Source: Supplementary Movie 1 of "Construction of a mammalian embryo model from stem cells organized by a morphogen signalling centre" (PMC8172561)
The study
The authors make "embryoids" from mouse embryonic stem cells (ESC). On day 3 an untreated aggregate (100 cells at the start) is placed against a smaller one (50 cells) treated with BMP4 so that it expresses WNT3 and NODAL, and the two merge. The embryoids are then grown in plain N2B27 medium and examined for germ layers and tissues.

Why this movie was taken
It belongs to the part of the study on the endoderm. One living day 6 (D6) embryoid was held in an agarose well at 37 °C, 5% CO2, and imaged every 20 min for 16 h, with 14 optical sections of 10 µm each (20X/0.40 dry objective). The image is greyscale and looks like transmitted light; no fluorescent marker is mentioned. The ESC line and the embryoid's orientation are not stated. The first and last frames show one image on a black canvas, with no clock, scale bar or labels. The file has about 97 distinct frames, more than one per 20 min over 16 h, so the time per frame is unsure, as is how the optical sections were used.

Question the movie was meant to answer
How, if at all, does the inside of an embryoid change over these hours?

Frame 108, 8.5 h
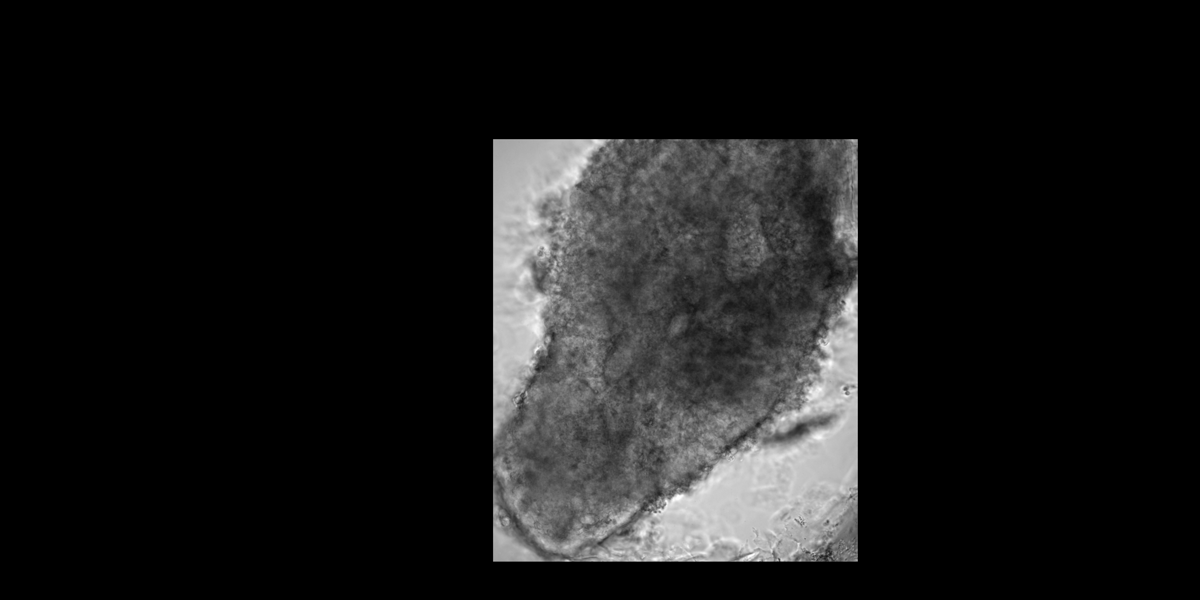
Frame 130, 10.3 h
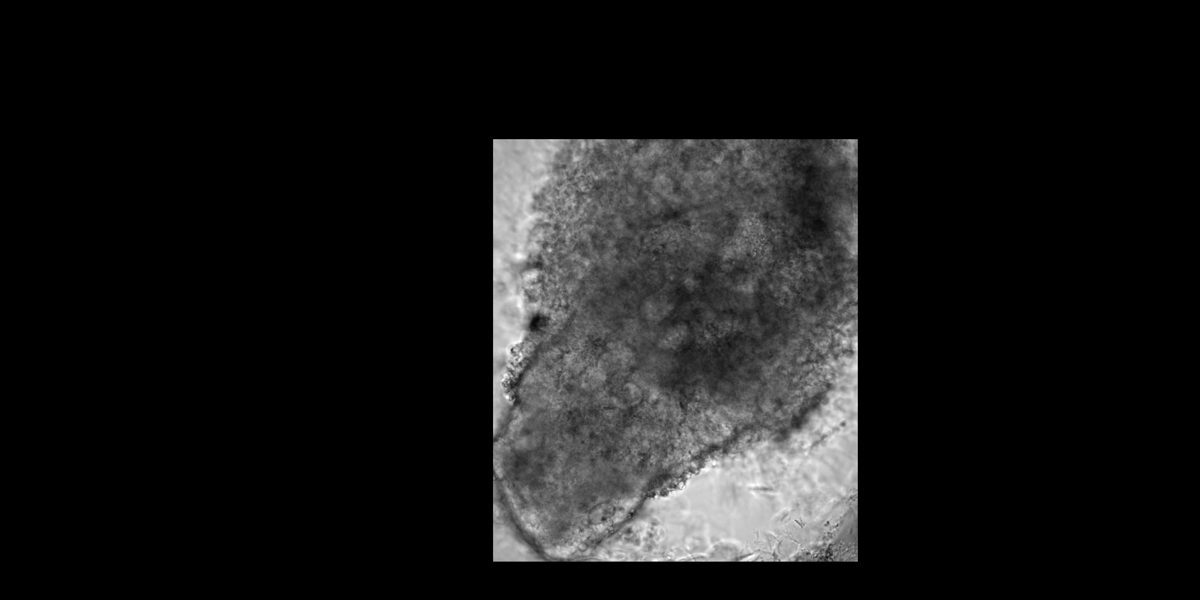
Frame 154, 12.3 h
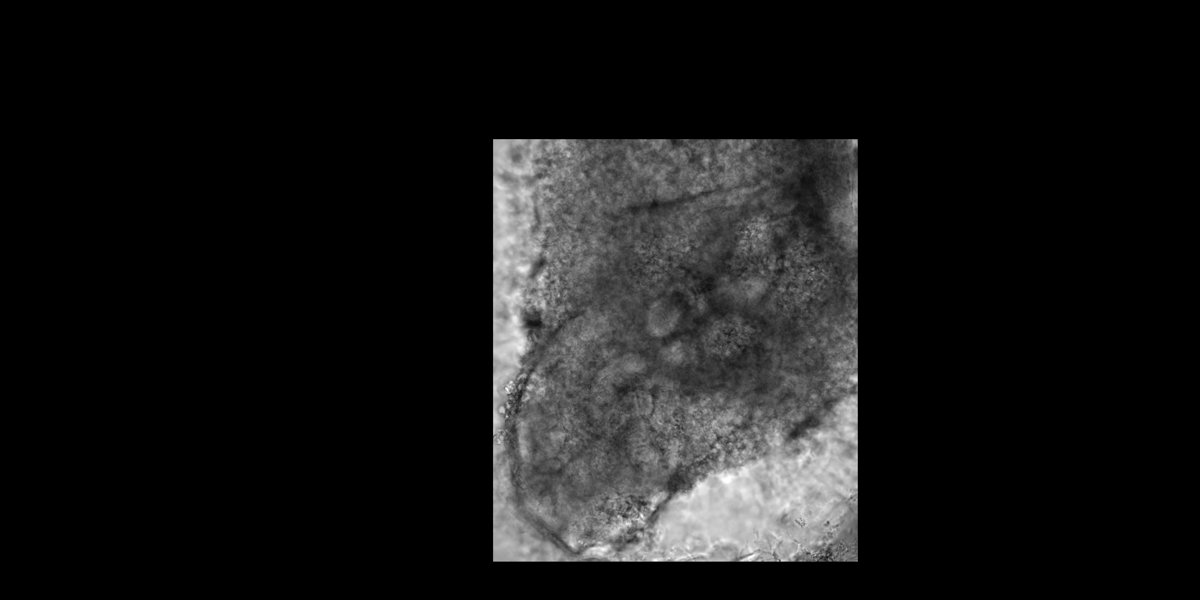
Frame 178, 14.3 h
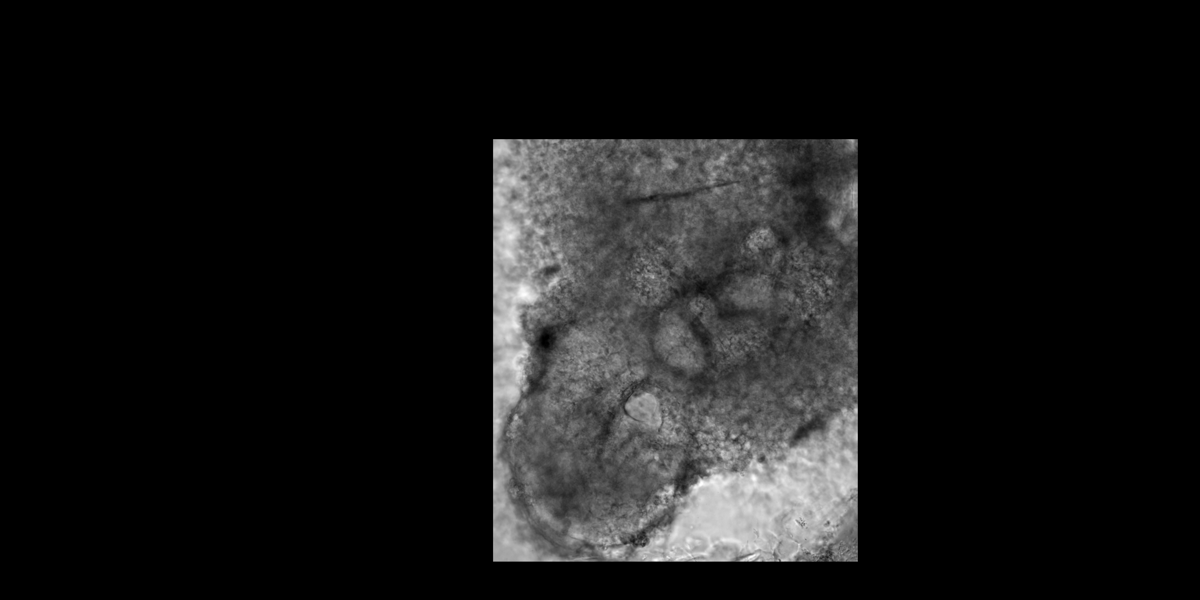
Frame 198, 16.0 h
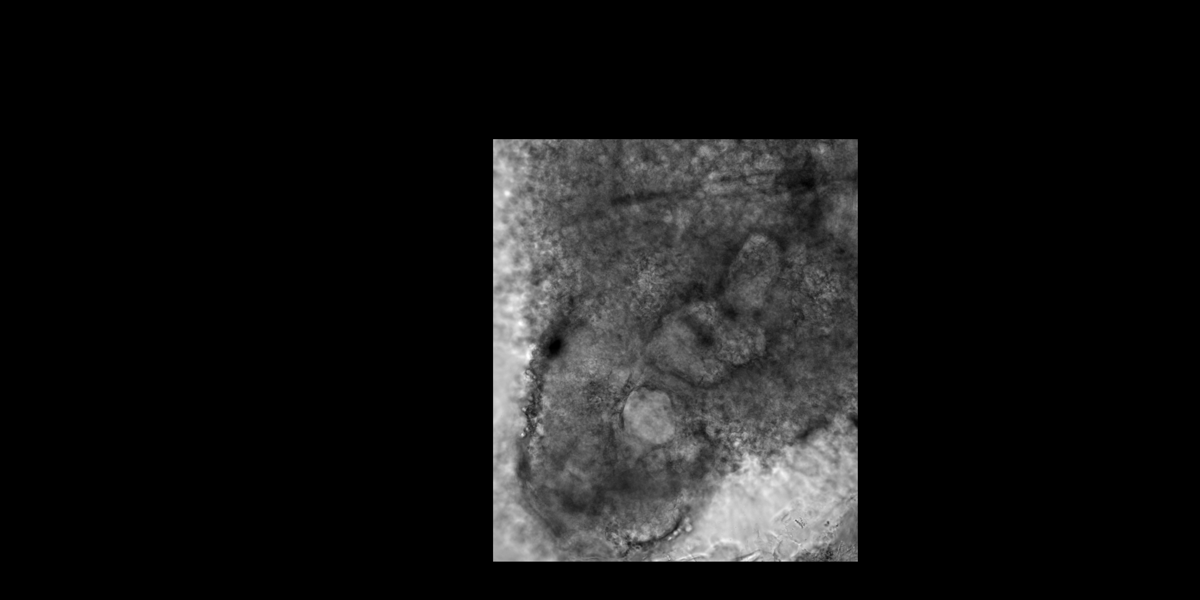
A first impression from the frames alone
One clear, crisp pocket inflates and rounds while neighbouring spaces stay granular. The frames show a faint oval at about 12.7 h becoming a small pointed pocket at about 14.2 h and a larger, nearly round, sharply bounded one by 16.0 h. Its interior is the most uniformly clear in the embryoid; the other spaces keep a mottled or granular interior. Epithelial lumens commonly round up when fluid enters a sealed cavity. By inference this pocket is under pressure, and its lining or contents differ from those of the other spaces. It forms at the waist, between two regions with different surface behaviour, so it may belong to another tissue than the mid-body row. Fluid entry by transport cannot be told from cells withdrawing around a passive space.

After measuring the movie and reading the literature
One separate cavity enlarges inside a mouse embryoid
In the one living mouse embryoid filmed, a clear, sharp-edged cavity at the base of the free lobe grows about fourfold in outline area and is still separate at the end, while two cavities in the middle join up; the paper already describes many such cavities, and whether this one truly swells or partly moves into view is not settled.

The claim of inflation lacks its key tests. Volume needs the original sections, pressure and sealing need puncture or dye, and lining needs a marker; none is available. The one indirect test came out against it or neutral. Tissue 30-36 px from the pocket centre moves outward by 3.0-3.7 px in each half of the growth, but 8 to 15 of 80 random centres do as much, and farther out in the second half the motion falls below what a simple push predicts.

What is seen is one pocket in one embryoid. Its traced outline grows from 543 to 2222 px2 between frames 158 and 198, 4.1-fold, with small reversals. The rim is sharp and the inside stays about 1.5 times as bright as the ring around it. Fixed crystals stay registered and in focus and tissue similarity shows no break, so a stage jump is unlikely. Movement of the embryoid itself through the plane is not excluded: a clear space at the waist fades from view at frames 168-174, beside the growing pocket.

Two parts of the first description fail. Circularity, aspect ratio and solidity show no trend, although a pointed corner is lost late. The pocket is not the only clear space: at frames 158-170 its texture overlaps that of three of five other spaces, and one is clearly granular. It becomes the smoothest later, which focus alone could give.

I still judge real enlargement more likely than not, at about 70%, because the growth is sustained, the rim stays sharp, and the gap to the nearest mid-body space is narrower late than early, though it widens a little in the last three frames. This is inference. Comparison with other systems cautions against reading pressure from growth: epiblast lumens fuse with negligible pressure.

The paper says that Sox17-lined cavities align and merge at D6-D7, citing this movie. Its stainings show rings apart from the midline row at D5.5, and 35% of 100 embryoids at D6.5 fall in a group pictured with separate rings, one large and near an end. The pocket is probably such a cavity that has not yet joined. What remains new is the growth curve of a single pocket and its separateness at the last frame, a modest new case of a known process.

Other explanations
(1) A cavity of roughly fixed size moves or tilts through the displayed plane: about 25%. For: the waist space beside it fades from view as the pocket grows, the choice of plane is unknown, and surrounding tissue gives no outward motion above chance. Against: crystals stay in focus, which excludes a stage jump but not movement of the embryoid; no break in tissue correlation. (2) Passive opening as cells withdraw or die, without fluid transport: a mechanism within real growth, about 20%. For: little motion beyond 36 px in 178-198. Against: sharp, continuous rim without visible debris. (3) Joining or drainage of the waist space into the pocket: about 10%. For: the timing of its fading, 168-174. Against: a dark fold separates the two and no opening is seen; the largest growth comes later (184-198). (4) Non-endodermal cavity (vessel or coelom-like): about 10%, overlapping the above. For: it stays apart, and the paper reports Kdr-positive vessels at D6. Against: separate Sox17 rings are known. (5) The difference in clarity is optical (focus, tissue above and below): not excluded, and enough to explain the texture contrast. Percentages overlap because mechanism, plane and identity are separate questions.

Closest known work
Nearest: PMC8172561 (source, opened): multiple Sox17-lined cavities that merge, and a group pictured with separate rings. Left as new: only the outline growth curve of 1 pocket in 1 embryoid and its separateness at the last frame. PMC12238380 (opened, passages): in MDCK cysts, pancreatic spheres and epiblast models several lumens form and fuse to one; pressure dominates fusion in the first two, while epiblast lumens fuse by cell motion with negligible pressure. Same: multiple lumens going to one. Different: tissue, and they measured pressure, which is not possible here. PMC9033300 (opened, searched for lumen and cavity): endoderm-like region in gastruloids; one background hit, no comparable cavity found. PMC6912163 (abstract only): lumen coalescence and expansion in the mouse blastocyst. PMC9534772 (abstract only): embryo model to day 8.5.

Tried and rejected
Outward push on surrounding tissue: a wide-window estimate suggested it, but that window leaks from the rim; smaller windows limited it to about 36 px, and random-centre controls then showed that even this is not unusual (8-15 of 80 controls as large). It is withdrawn as support. Rounding as a trend: rejected. Uniquely clear from the start: rejected. Spliced or interpolated frames and stage refocus: not found. Acceleration after frame 184 (0.40 to 1.09 px per distinct frame): not claimed, because of edge noise and a dark frame. Gap tracing before 158: failed to lock on. A fixed brightness box for the waist space stayed at 104-111 over 158-182 and did not detect the fading that is visible in the images, so that box is not used and the fading rests on eye. Replication in Movie 2: impossible.

